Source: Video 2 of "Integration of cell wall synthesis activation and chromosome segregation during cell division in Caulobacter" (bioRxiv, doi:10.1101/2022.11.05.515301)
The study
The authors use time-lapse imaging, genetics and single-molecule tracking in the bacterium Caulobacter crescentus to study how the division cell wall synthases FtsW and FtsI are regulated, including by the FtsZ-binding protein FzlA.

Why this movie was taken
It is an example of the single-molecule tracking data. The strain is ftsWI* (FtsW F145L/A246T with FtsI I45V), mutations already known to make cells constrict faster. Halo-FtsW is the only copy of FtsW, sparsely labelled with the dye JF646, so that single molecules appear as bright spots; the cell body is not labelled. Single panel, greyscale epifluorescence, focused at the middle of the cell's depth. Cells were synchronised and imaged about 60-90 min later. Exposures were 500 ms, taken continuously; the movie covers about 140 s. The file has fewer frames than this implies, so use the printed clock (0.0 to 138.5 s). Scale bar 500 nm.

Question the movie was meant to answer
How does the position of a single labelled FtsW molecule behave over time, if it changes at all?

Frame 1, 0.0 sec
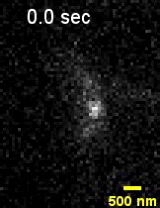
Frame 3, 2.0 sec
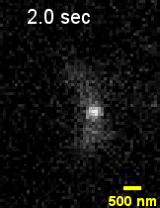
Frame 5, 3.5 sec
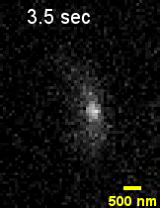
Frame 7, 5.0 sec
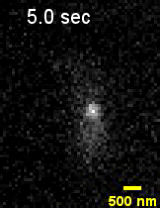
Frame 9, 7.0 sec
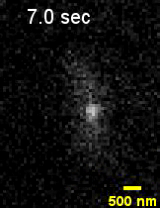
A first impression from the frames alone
One FtsW molecule sweeps back and forth across the division plane for the whole movie, as expected of about one full turn of a ring, without release or a switch to fast motion. Seen: the molecule moves about 310 nm to one flank by roughly 42-45 s, about 420 nm to the other flank by about 93 s, then about 370 nm back by 138.5 s, at 7-11 nm/s in projection. It moves most slowly at the edges, and I see no diffusive episode. Established: in E. coli, synthesis-linked FtsW moves at about 9 nm/s and FtsZ-following FtsW at about 30 nm/s. Inference: this is an actively synthesising enzyme on a septal ring. In the hyperactive mutant the active state may rarely be interrupted. One molecule from one strain cannot show that the mutations cause this.

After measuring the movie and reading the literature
Slow back-and-forth sweep of one FtsW molecule
One fluorescent molecule of a bacterial cell-wall-building enzyme glides slowly from side to side across the division site for more than two minutes, a track that the authors already plot, with the speed of each sweep, in their own figure.

What cannot be tested comes first. Nothing in these movies blocks wall synthesis or alters FtsZ, there is no fiducial, and no other mutant movie exists. That this molecule is synthesising wall, or that the mutations cause its behaviour, is therefore inference.

The observation is real for 1 of 1 molecule. A fit in all 167 frames shows it crossing the division plane three times, turning near 48 and 92 s. Straight segments give 6.7, 10.7 and 9.1 nm/s over 326-462 nm. Displacement grows about as time squared, and confined random walks almost never match its persistence. Drift is unlikely but not closed: the cell's own haze moves opposite to the spot from 5 to 20 s, yet moves with it in the first 10 s, and there is no x reference after 30 s. The spot also slips 40-60 nm along the cell late on, which I cannot explain.

The interpretation holds in part. The speeds match the authors' slow FtsW population, 10.8 nm/s, and not their fast one, 51.4 nm/s, as well as the synthesis-linked class in E. coli. "About one full turn of a ring" is not shown. One-way circling needs a change of speed and gives 1.36 turns; it ties with straight sweeps plus pauses. Simulated tracks of either kind would have been told apart clearly, and the real one falls between them, so neither simple picture is right. Reversal is plausible: the authors see molecules change direction, and 29% of B. subtilis synthase runs end that way.

The reader's wider guess, that the active state is rarely interrupted in this mutant, goes against the paper's population data: about half of FtsW molecules are stationary, for 16.2 s on average, and slow runs average roughly 12-18 s. This 138-s track is a long example, not a typical one. A pause at the edge would also look like rounding a corner.

Wild-type Videos 3 and 4 last 35 and 29 s, too short to test a two-minute run; one shows clear directed motion, the other is irregular.

The finding is already in the source. Fig. 2A iii-iv plots this molecule with 6.8, 11.0 and 9.5 nm/s, and the text interprets slow FtsW as active and more processive. What remains is a caveat: straight segments do not separate circling from reversing, and the plot's time axis is several seconds off the movie clock. Cells stood upright would settle the geometry. Low interest as a new finding.

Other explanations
1. Reversals and/or stationary pauses (55%). For: ties in fit; the paper reports molecules changing direction and a stationary fraction of about 50% with mean lifetime 16.2 s in this mutant; in B. subtilis 29% of processive PBP2B runs end in a direction change. Against: turns fall at the edges of the range, as a ring seen edge-on predicts; the pause model also fails the simulation.
2. Drift of stage or cell (5%). Against: haze moves opposite to the spot from 5 to 20 s; neighbour steady in y. For: haze moves with the spot in the first 10 s, and x is unchecked after 30 s.
3. Riding treadmilling FtsZ (12%). Against: speed far below the fast population. For: treadmilling speed in Caulobacter was undetermined.
4. Confined diffusion (under 2%): rejected.
5. More than one dye in the spot (10%). Amplitude is fitted slightly better by one 14% drop at 37 s (170 to 146) than by a line, too small for loss of one of two equal dyes and mixed with bleaching haze; integrated signal puts the drop at 17 s.
6. Spot width gives no consistent depth difference between sweeps; uninformative.

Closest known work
Nearest: the source preprint itself (opened), same molecule and speeds.
PMC9525312 (opened): E. coli FtsN and active FtsWI about 9 nm/s, inactive FtsWI about 30 nm/s; same speed class, with perturbations.
PMC10994842 (opened): B. subtilis PBP2B in upright cells, synthesis-driven runs, 29% ending in a direction change; resolves the geometry this movie cannot.
PMC6386697 (opened): S. pneumoniae PBP2x:FtsW moves by wall synthesis, independently of FtsZ.
PMC10994846 (abstract; opened, no passage matched): S. aureus FtsW/PBP1 processive movement.
PMC10683668 (published version) and PMC8085133 (E. coli two-track paper) could not be opened.
Left as new: nothing biological; only the caveats on geometry and on the figure's time axis.

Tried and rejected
Constant-speed rotation (rms 29 nm, BIC 940.1) and plain zigzag (overshoots first turn, 936.0). Confined random walk. Spot width, brightness and sideways offset as depth signals. Neighbour's haze as an x reference. Intensity step as a count of dyes. Right-hand spot of Video 4, not reliably tracked. My first reading that rotation and paused zigzag merely cannot be separated: simulation shows neither fits.

